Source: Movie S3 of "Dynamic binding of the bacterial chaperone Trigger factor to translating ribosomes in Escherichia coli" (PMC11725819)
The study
The authors track single molecules of Trigger factor (TF), a chaperone that binds ribosomes carrying a growing protein chain, inside living, growing Escherichia coli, to measure how it interacts with ribosomes.

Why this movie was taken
It is one example trajectory of normal TF. TF fused to HaloTag (TF-Halo) is expressed from the chromosome and sparsely labelled with the dye JFX549, so that single molecules can be followed. Cells grow in small colonies on an agarose pad at 37 °C. Grey image: widefield fluorescence; a bright spot is labelled TF-Halo. Orange lines: cell outlines from phase contrast. Per the legend, yellow, magenta and green mark states 1, 2 and 3 of a diffusion model fitted to the trajectory; state 3 is the fastest. The small dark ellipse on the spot is not explained; it probably marks the fitted position. Each frame is 5 ms (3 ms laser illumination); playback is 10 times slower than reality. There is no printed clock. Scale bar 1 µm.

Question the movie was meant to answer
How does a single TF-Halo molecule move in the cell over time, and does its diffusion state change?

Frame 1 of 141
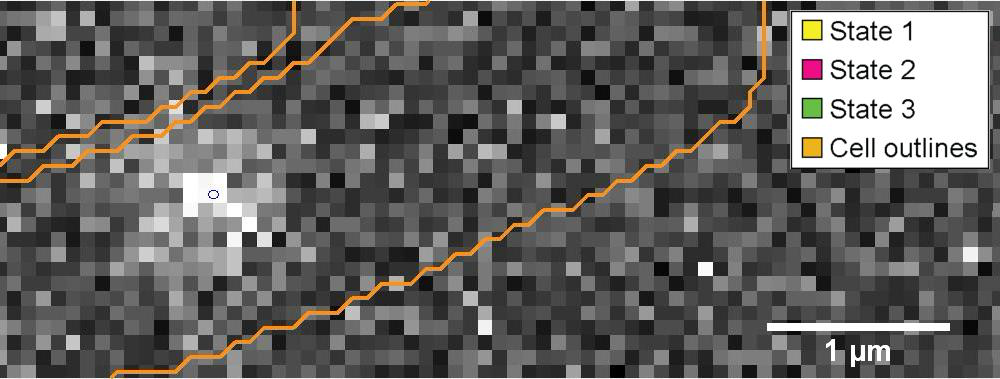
Trigger factor (TF) is the chaperone that meets new proteins as they leave the ribosome. From other work, it docks on ribosomal protein uL23 beside the exit tunnel, shields the emerging chain from misfolding, then leaves and can rebind; off the ribosome it partly forms dimers. Mobility can therefore report binding: a TF-Halo molecule on a translating ribosome, often part of a polysome, should barely move between 5 ms frames, while free TF should cross a large part of the cytoplasm in a few tens of milliseconds. By following one molecule, the experiment probes how long it stays in each kind of motion and when it switches.

Here one labelled TF-Halo lies inside a rod-shaped cell packed against a neighbour in the colony, nearer that neighbour's side than the opposite one. Most TF in the cell is unlabelled and invisible. The signal spreads over roughly 0.8 µm around a small bright core, well beyond the few hundred nanometres expected of a stationary, focused dye. The molecule was probably moving during the 3 ms exposure, which favours unbound TF, although defocus could also broaden it. With no steps yet and no state colour shown, binding cannot be judged.

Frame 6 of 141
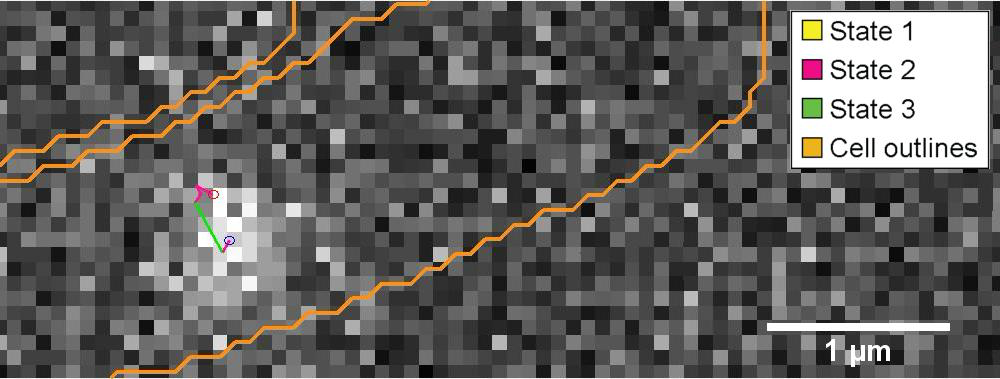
TF-Halo moves little at first, makes one long jump, then slows again. Its first three steps are only about 0.05–0.1 µm each and are assigned to state 2. A single state-3 step of about 0.3 µm then carries it across the cell's width, away from the neighbour, and the next step is short and back in state 2. The fluorescence itself shifts and stays shifted, so the displacement is probably real.

The legends of this study's companion tracks call state 3 free TF, state 2 short binding to a ribosome carrying a nascent chain, and state 1 long binding. If the same scheme applies here, the jump is TF leaving a ribosome, diffusing for milliseconds and being caught again. One fast step cannot prove this: free diffusion includes some short steps by chance, blurred spots are located imprecisely, and the model must assign a state from very few steps. The assignment also rests on mobility, since no ribosome is labelled.

The spot stayed broad while TF moved little, so my earlier lean toward unbound TF is weakened and defocus becomes a likelier cause of the spread.

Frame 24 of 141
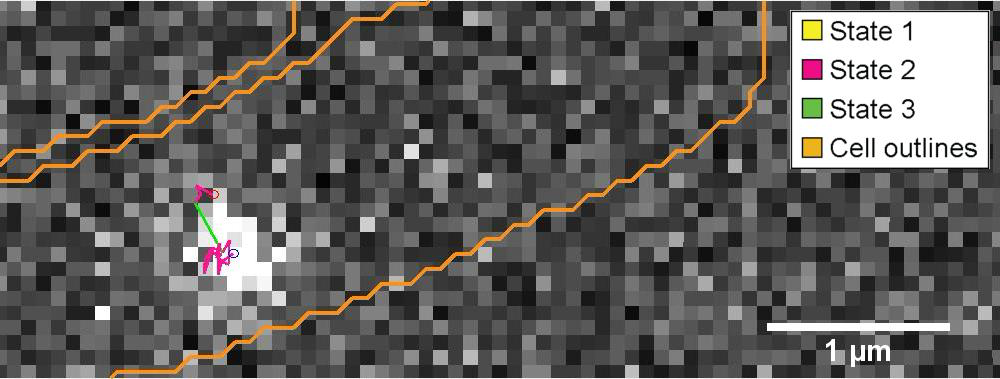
TF-Halo now stays put: for about 90 ms after its jump it remains in state 2, wandering within roughly 0.2 µm and repeatedly doubling back near where it landed. Free TF would typically spread by around 1 µm in this time (assuming a few µm²/s), so a run of purely free diffusion is unlikely to stay this compact. This strengthens the earlier idea that TF was caught by a large, slow partner.

A translating ribosome, perhaps in a polysome, is the likeliest candidate, because known ribosome motion is slow enough to keep TF in so small a patch. A free ribosomal subunit should usually wander further, though this one short run cannot exclude it. No ribosome or nascent chain is labelled, so neither binding nor chaperoning is seen directly.

The signal stays broad and changes shape while its position hardly drifts, again favouring defocus and photon noise over fast motion. Some of the back-and-forth is therefore probably localization error.

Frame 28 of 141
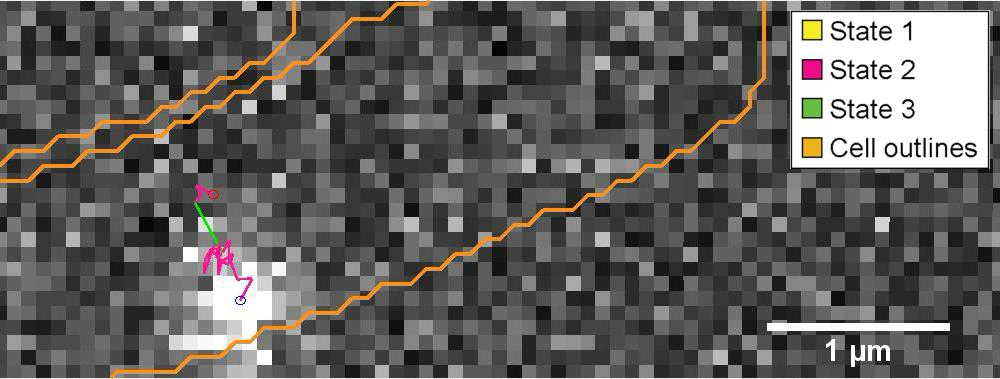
TF-Halo leaves the patch it had held for about 90 ms and moves roughly 0.25 µm in 20 ms, to within about 0.2 µm of the cell edge away from the neighbour. It gets there in four steps of about 0.05–0.14 µm, the last the longest, all still assigned to state 2. The fluorescence moves with the fitted position, so this is more than localization error.

This is far for TF held on a translating ribosome or polysome: at the 0.03–0.06 µm²/s measured for most ribosomes in growing E. coli (PMC8986856), 20 ms usually gives less than 0.1 µm of true motion. The compact hold before it still fits a translating ribosome, but this drift does not fit one well. TF may have let go so briefly that the model did not call state 3. Riding a free ribosomal subunit, at about 0.3–0.7 µm²/s, would also fit, but only some 6–7% of subunits are free at any moment (PMC8986856), so that is less likely. State 2 could thus cover more than one situation. A chance run of aligned steps, helped by imprecise fits, also remains possible.

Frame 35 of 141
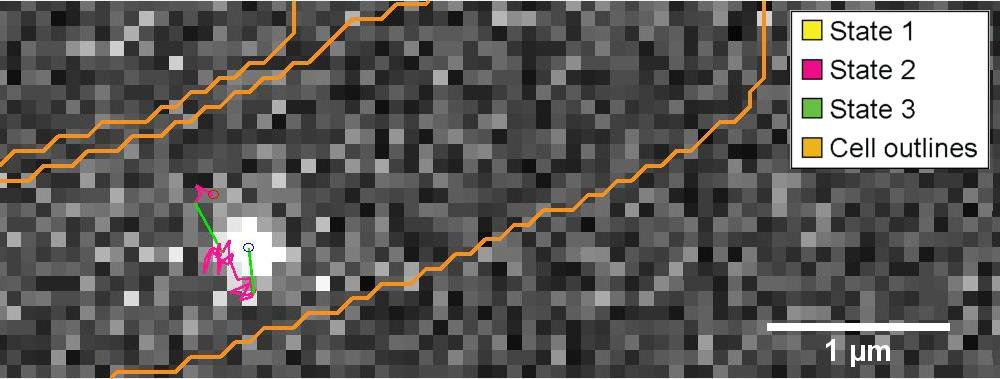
After the drift toward the cell edge, TF-Halo settles there for about 30 ms in state 2, doubling back within roughly 0.15 µm. It then makes a single state-3 step of about 0.25 µm back toward the cell interior, ending beside the patch it held earlier. The fluorescence moves with the fit.

This is the second switch to state 3, and it fits TF releasing a slow partner. A step this long in 5 ms is expected of free TF at a few µm²/s but is improbable for a ribosome, and even for a subunit at a few tenths of a µm²/s. The renewed pause suggests the drift was brief, perhaps a short release and recapture that the model missed, rather than steady travel on a mobile partner.

The spot is also more compact, so TF may have moved in depth toward focus. One step cannot yet show sustained free diffusion.

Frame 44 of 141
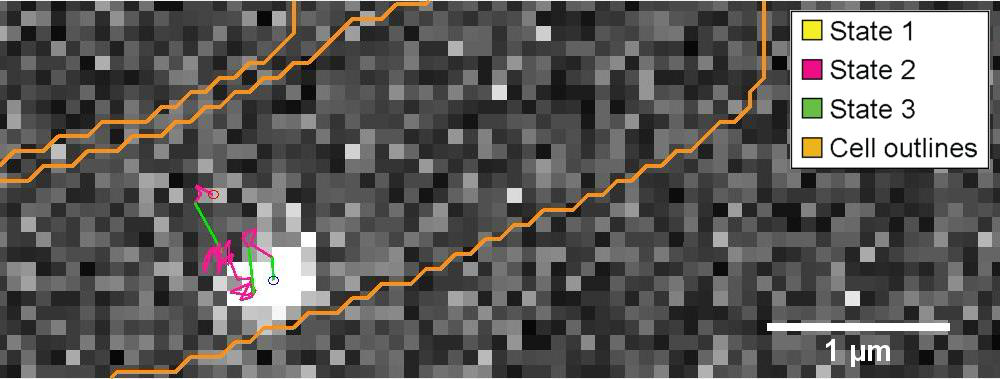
TF-Halo slows again after the second state-3 jump, so that fast episode lasts only one step. For about 40 ms it is back in state 2, first turning within roughly 0.1 µm for about 30 ms. It then shifts 0.12–0.15 µm and takes a state-3 step of about 0.12 µm, ending about 0.2 µm from the cell edge away from the neighbour.

The compact phase again fits TF caught by a slow partner. Ribosomes are abundant, so capture within milliseconds is plausible, but a run of short steps by free TF cannot be excluded over so few frames.

This third switch is the weakest sign of release: the state-3 step is no longer than the state-2 step before it. The model probably also weighs neighbouring steps and fit precision, so TF may have let go slightly earlier. The signal fades and spreads just before the switch, then recovers, which fits movement in depth or motion blur and makes those positions less certain.

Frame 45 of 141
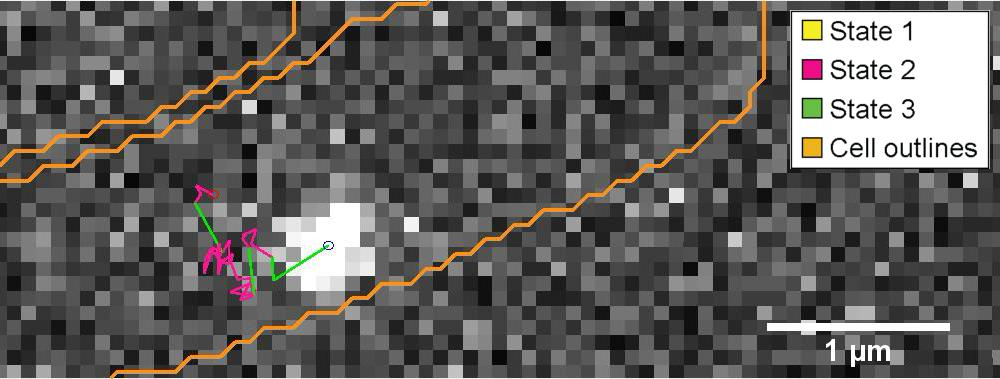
TF-Halo has probably let go of its slow partner and is diffusing freely. It makes its longest step so far, about 0.35 µm in 5 ms, and the fluorescence moves with the fit. This is the second state-3 step in a row, the first time the fast state has outlasted a single step. A displacement this large fits free TF at several µm²/s, but is very unlikely for TF on a ribosome or a slow subunit.

The weak switch in the last note now looks more credible: that short step probably belonged to the start of this release, since free TF also takes short steps by chance and the model likely weighs neighbouring steps.

TF moves mostly along the cell's long axis and slightly inward, leaving the region it had occupied since the start. One step shows no preferred direction. Two steps cannot separate TF monomers from dimers, or tell how long the free phase will last.

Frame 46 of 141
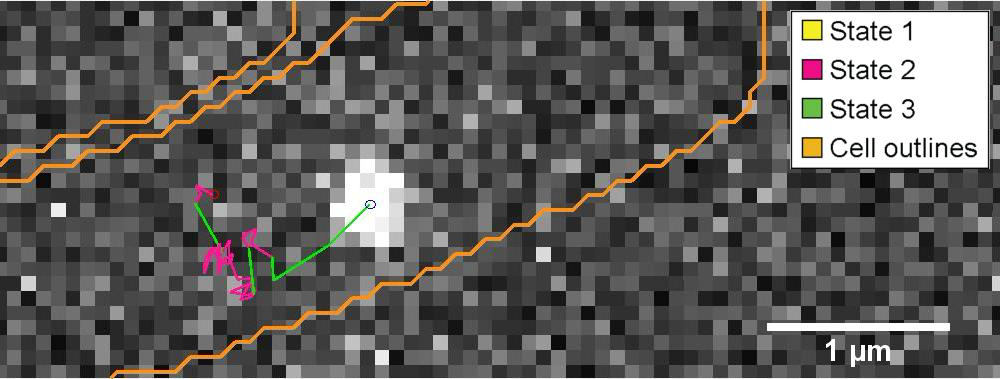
TF-Halo stays free for a third step in a row, so this is now the clearest release in the track. It moves another 0.3 µm or so in 5 ms, again in state 3, and the fluorescence moves with the fit. The last two steps together carry it almost 0.7 µm in 10 ms, farther than it strayed during the roughly 90 ms it was held earlier. Neither a ribosome nor a slow subunit should travel that far so quickly.

The three fast steps correspond to roughly 4 µm²/s, which is plausible for a free chaperone in crowded cytoplasm. So few steps leave this very uncertain, and they cannot distinguish monomer from dimer.

TF continues along the cell and further inward from the nearby edge. Two similar directions in a row are common by chance, so this needs no directed transport. Being free lets TF sample distant ribosomes within milliseconds; no recapture is visible yet.

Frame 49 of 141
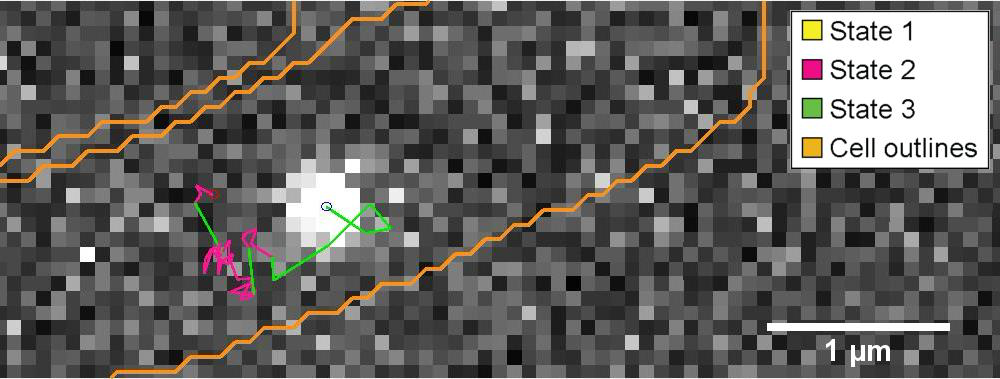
TF-Halo remains free: three more state-3 steps bring this fast run to six steps, about 30 ms, so sustained free diffusion now has better support than in the earlier one-step excursions. The molecule first moves about 0.17 µm toward the nearby cell edge, then 0.13 µm and 0.27 µm back, crossing its own path. These reversals support random diffusion over directed transport.

The two shorter steps overlap in size with state-2 steps. They could hide a fleeting encounter with a ribosome, but free TF is expected to take such steps often, and the next long step shows no lasting capture. Averaging all six steps lowers my rough estimate from 4 to about 3 µm²/s, still far above a ribosome's mobility and still too uncertain to tell monomer from dimer.

The signal becomes irregular during the first step, consistent with TF moving during the exposure. TF has probably passed many ribosomes without staying on one.

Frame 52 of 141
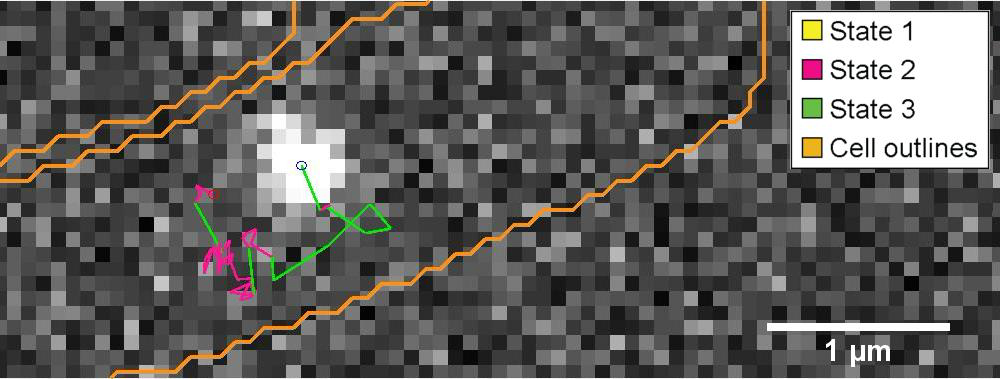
TF-Halo pauses for about 10 ms and then moves fast again, ending the six-step free run with what may be a brief encounter. After two state-2 steps of only about 0.02 and 0.06 µm, a state-3 step of about 0.27 µm takes it across the cell's midline to the neighbour's side. The fluorescence holds its place and then shifts with the fit.

For free TF at my rough 3 µm²/s, two such short steps in a row should be rare, perhaps under 1% for any given pair. The study's example track of TF FRK/AAA, a mutant that binds ribosomes poorly, shows no such pair in nearly 100 steps, so a short capture by a ribosome is plausible. Still, that is one track of a faster-moving molecule, many step pairs give chance its opportunities, and movement in depth is invisible here. If this was a ribosome, TF left far sooner than the half-times of about 2–50 s measured on nascent-chain complexes in vitro (PMC9452904), so TF may have sampled it without engaging stably. One fast step cannot show whether free diffusion has resumed for long.

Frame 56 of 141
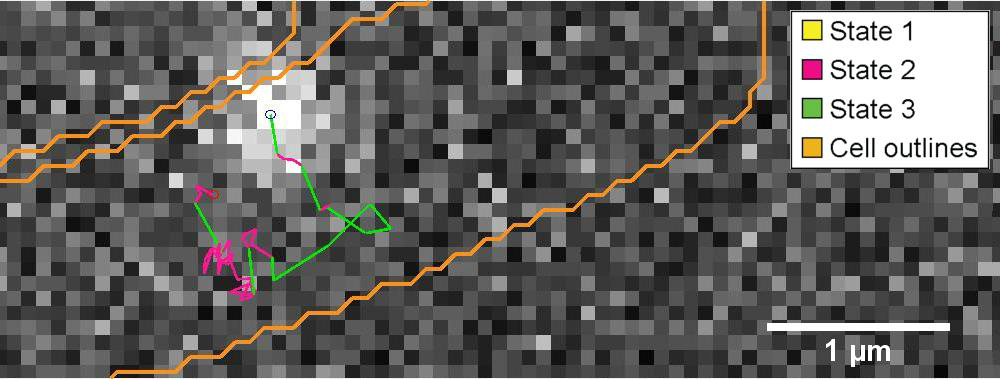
TF-Halo slows again for about 15 ms and then makes another fast step, so the previous state-3 step did not begin a long free run. Three state-2 steps of only about 0.04–0.055 µm precede a state-3 step of about 0.2 µm, which brings TF to within roughly 0.2 µm of the edge facing the neighbour. The fluorescence shifts with the fit; its spill across the outlines is optical spread, not entry into the neighbour.

At my rough 3 µm²/s, three such short steps in a row would be much rarer than the earlier pair, so brief capture by a slow partner is better supported here. All three steps point much the same way, covering about 0.14 µm, perhaps more like a free ribosomal subunit than a polysome, but localization error could account for part of that.

These short pauses between jumps fit TF sampling ribosomes or subunits without stable engagement. The dimmer, broader signal before and during the jump makes the last positions less certain.

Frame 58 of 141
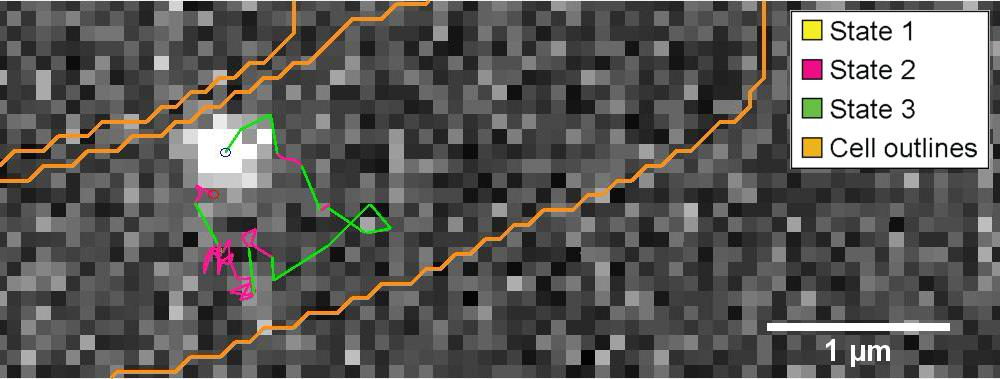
TF-Halo is probably still free: two more state-3 steps of about 0.18 and 0.15 µm turn the last jump into a three-step fast run of about 15 ms. It veers away from its course toward the neighbour-facing edge and travels mostly back along the cell, ending slightly farther inside and about 0.25 µm from where the track began. The turn may reflect the nearby membrane limiting its path, but random diffusion alone explains it.

These three steps give roughly 2 µm²/s, below my earlier 3 but well within the scatter of so few steps. The shrinking step lengths could be chance or a coming encounter; no capture is visible yet.

The signal becomes brighter and more compact while TF is called fast, so TF has probably moved in depth toward focus. The broad spot seen during slow phases therefore reflects depth more than mobility, and these positions are more reliable than the last few.

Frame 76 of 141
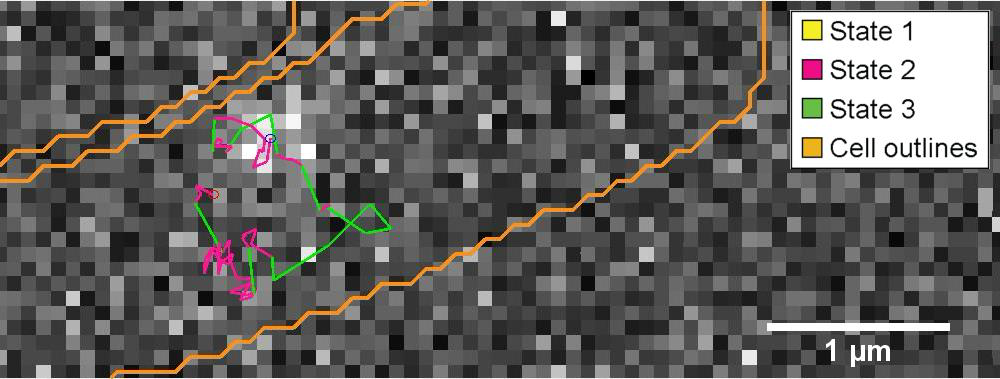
TF-Halo is probably caught again, as the shrinking fast steps hinted. For about 45 ms it stays in state 2 within roughly 0.1 µm, while the signal is bright enough for good localization. This is among the better-supported holds so far: it corresponds to 0.1 µm²/s or less, error included, compatible with a translating ribosome.

A single state-3 step of about 0.18 µm toward the neighbour-facing edge then suggests release. The next 40 ms are called state 2 again, but TF is looser here: it first arcs almost 0.3 µm along the edge and inward in about 15 ms, then turns inward and doubles back. These eight steps average roughly 0.4 µm²/s, and the arc keeps its direction, so fit error alone does not explain it. Brief freedom followed by recapture that the model did not separate is a likely reading; a free subunit also fits but is a scarcer partner. State 2 therefore again seems to cover more than one kind of motion.

The signal fades near the end, probably from movement in depth, so the last steps are less certain. State 1 has not appeared.

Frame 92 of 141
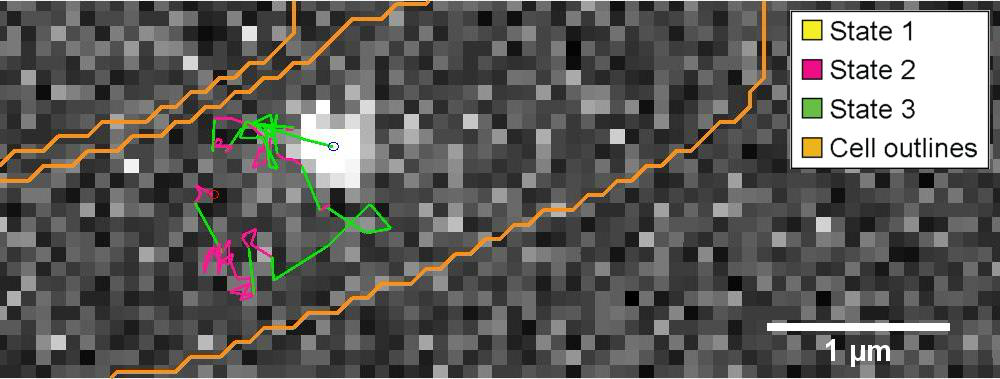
TF-Halo has probably let go again, but its return to state 3 is harder to read than earlier ones. For about 45 ms nine steps, mostly about 0.1–0.25 µm, are called fast, yet they keep reversing within a patch about 0.3 µm across, on the neighbour's side of the cell. Free TF at my rough 3 µm²/s would typically spread two to three times farther, and in the study's example track of the poorly binding FRK/AAA mutant no stretch of this length stays so compact. The membrane may limit TF, or TF may still be on a slow partner, with poor fits to the dim, irregular signal lengthening the steps. State 3 alone is therefore weak evidence of release here.

A state-2 pause of about 20 ms follows, with four steps inside about 0.06 µm, which could be another brief capture. TF then takes three state-3 steps: one back of about 0.2 µm, and two of about 0.28 and 0.16 µm along the cell and slightly inward. The last two run in the same direction and carry it about 0.45 µm in 10 ms, and the now much brighter fluorescence moves with it, so free diffusion is convincing at this point. State 1 is still absent.

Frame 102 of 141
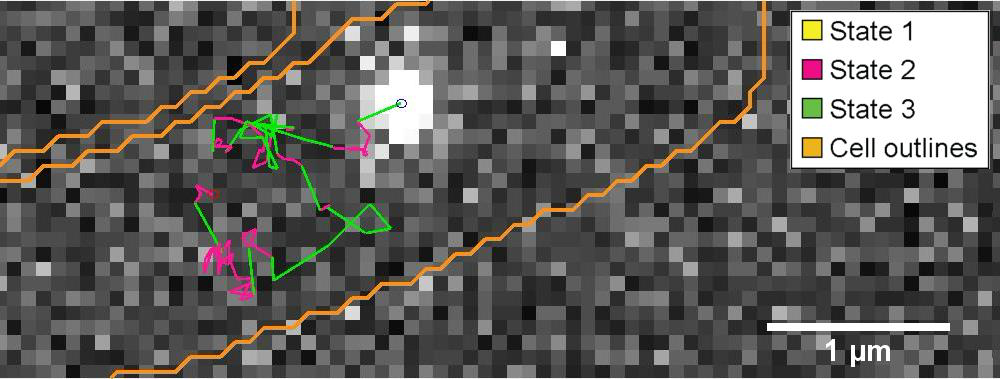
TF-Halo is probably caught once more, since the last run of free motion lasts only three steps before state 2 returns for about 45 ms. TF first shifts about 0.15 µm in 10 ms, then stays within roughly 0.1 µm for about 25 ms while its signal is bright and mostly compact, so poor localization is an unlikely cause of the slowing. Free TF at my rough 3 µm²/s should spread about 0.5 µm in that time, which makes capture by a ribosome likely.

Two state-2 steps of about 0.1 µm each then lead toward the neighbour-facing side, followed by a state-3 step of about 0.25 µm along the cell. The fluorescence moves with it, which fits release. The whole slow phase averages about 0.25 µm²/s, error included, but its middle is much slower, under 0.1 µm²/s, as expected on a translating ribosome. The looser start and end may therefore be unbound moments that the model merged, although a free subunit cannot be excluded. TF is now in cytoplasm it had not visited, and state 1 is still absent.

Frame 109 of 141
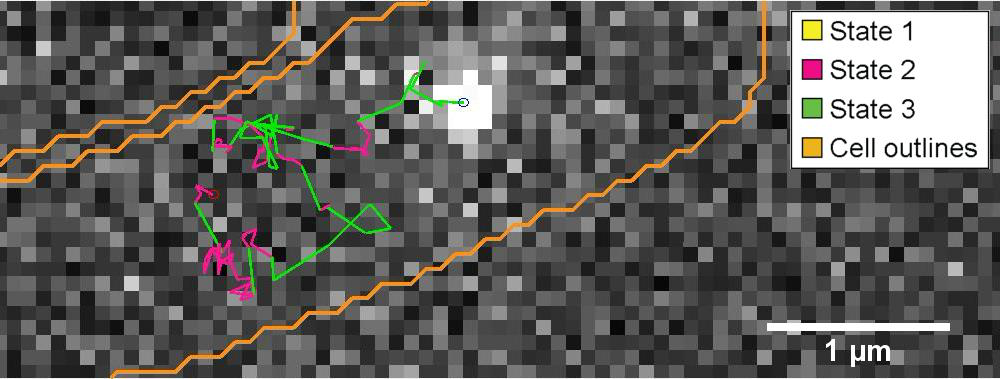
TF-Halo is probably mostly unbound now, because the last fast step leads into further state-3 motion broken by only one short pause. After another state-3 step of about 0.17 µm toward the neighbour-facing edge, TF makes two state-2 steps of about 0.03 and 0.07 µm. It then reverses inward in state 3 and heads along the cell, with four steps of about 0.17, 0.2, 0.03 and 0.13 µm.

The 10 ms pause could be TF touching a ribosome without engaging, but is too short to show binding. One state-3 step is as short as those in the pause, so the model evidently uses neighbouring steps and single labels deserve little weight.

These seven steps average only about 1 µm²/s, so my rough 3 µm²/s may have leaned on the longest jumps and made slow pairs look rarer than they are. Ribosome-bound TF should still not move this far. The mostly bright, compact signal supports real movement; state 1 remains absent.

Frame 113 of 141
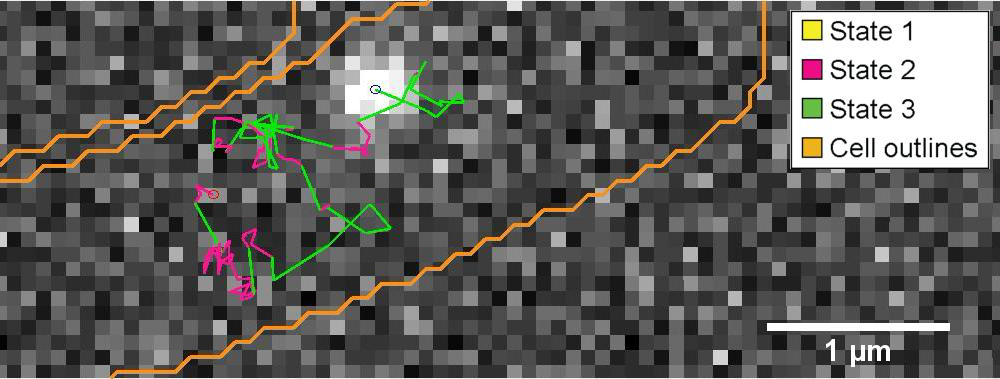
TF-Halo is probably still unbound, and no new capture is visible: four more state-3 steps extend the free run since the last pause to eight steps, about 40 ms. After a short step of about 0.05 µm, TF reverses along the cell with steps of about 0.18, 0.07 and 0.3 µm. Its net movement is almost 0.5 µm in 20 ms, far too much for TF on a translating ribosome and unlikely on a slow subunit. This return over ground it had just crossed fits random diffusion.

The eight steps average about 1.3 µm²/s, again below my early 3, though few steps leave a wide range and TF's monomers and dimers unresolved. The signal breaks up before the longest step, probably from movement within the exposure or in depth, so the two middle steps are less certain. It is bright and compact again at the end, which supports the overall displacement. TF is apparently passing through ribosome-rich cytoplasm without lasting engagement; state 1 remains absent.

